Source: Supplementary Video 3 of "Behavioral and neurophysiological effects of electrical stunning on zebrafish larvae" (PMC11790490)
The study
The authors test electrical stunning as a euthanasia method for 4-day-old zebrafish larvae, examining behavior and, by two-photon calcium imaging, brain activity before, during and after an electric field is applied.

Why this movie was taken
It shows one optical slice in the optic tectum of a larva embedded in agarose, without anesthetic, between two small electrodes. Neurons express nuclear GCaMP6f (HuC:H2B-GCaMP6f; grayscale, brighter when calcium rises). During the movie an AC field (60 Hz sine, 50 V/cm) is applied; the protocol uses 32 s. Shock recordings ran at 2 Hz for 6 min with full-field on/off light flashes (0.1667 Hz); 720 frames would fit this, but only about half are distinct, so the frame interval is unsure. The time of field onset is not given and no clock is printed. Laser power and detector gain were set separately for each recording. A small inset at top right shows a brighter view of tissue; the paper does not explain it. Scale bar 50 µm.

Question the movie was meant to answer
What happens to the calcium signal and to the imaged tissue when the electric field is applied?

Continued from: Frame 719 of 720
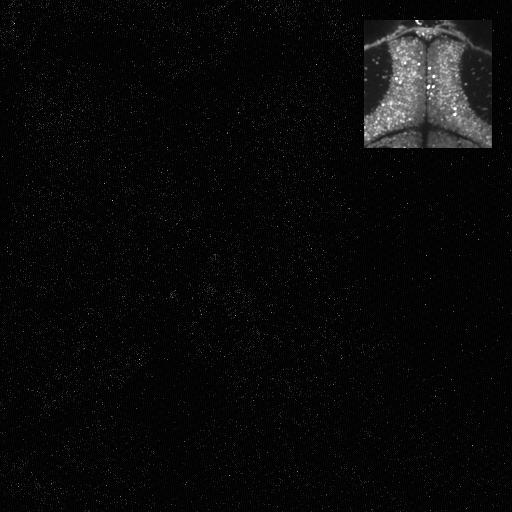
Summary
The tectum receives retinal input, and its periventricular neurons report calcium through nuclear GCaMP6f, which lags and blurs firing. Times are frame numbers; the exposure label spans frames 11 to about 74, which matches the 32 s protocol at 0.5 s per frame. At frame 1 few nuclei are bright. At frame 11 calcium already climbs from mid-tectum toward the caudal edge, probably because the field starts during that scan. By frame 13 neurons throughout the tectum, cerebellum and rostral clusters load calcium, roughly tenfold above the start, fitting mass depolarization with possible synaptic recruitment. The response peaks around frames 15–19, strongest rostrolaterally, then falls steadily to about half by the end of the field. Jerky movement, from muscle contraction or passive drive, carries the midline about 35–40 µm sideways and stops within about 2 s of the label ending. The signal then holds a plateau to about frame 110, falls at an increasing rate until about frame 230, rostral tectum first, drops below its starting level near frame 290, and ends at about a quarter of that level.

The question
The movie answers partly. It clearly shows that field exposure coincides with a broad calcium rise (frames 11–19), a decline that begins soon after the peak while the field is on, a pause when the field ends, and a later fall towards the noise. The tissue is displaced and jerked, with some change of plane, but shows no obvious tearing. The movie does not establish what the final darkness means. Suppressed firing, bleaching, defocus, acidification and indicator loss remain possible, and because the plane changed, frame 1 is an imperfect baseline. No flash response was identified before or after exposure, and the record before exposure is shorter than one flash cycle, so lost vision, reversible silence and death cannot be distinguished.

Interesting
First, the calcium fall during the field stops when the field stops. Depolarization block, channel inactivation or synaptic fatigue could end the drive under the field, and continued activity or overloaded pumps could hold the plateau. The break is clear and argues against steady bleaching, but movement stops at the same moment, so some of the earlier loss may be depth change. Voltage imaging with volumetric tracking, with and without synaptic blockers, could separate these.

Second, neurons flanking the midline are dimmer than lateral ones during the response (frames 13–19), at about 70% of the lateral level. They were already about 80% as bright before the field, so lower indicator expression probably explains much of this, with younger, less excitable neurons a possible addition. Normalizing to a calcium-insensitive nuclear marker and birthdating the cells would test it.

Third, a compact nucleus beside the cleft stays bright while its neighbours fade (frames 223–403), then dims gradually to the end. It may be an injured cell with trapped calcium, or simply a high expresser. Confidence is low, because depth drift could explain the fading. Volumetric imaging with a viability dye and a reference fluorophore, against unshocked controls, would help.

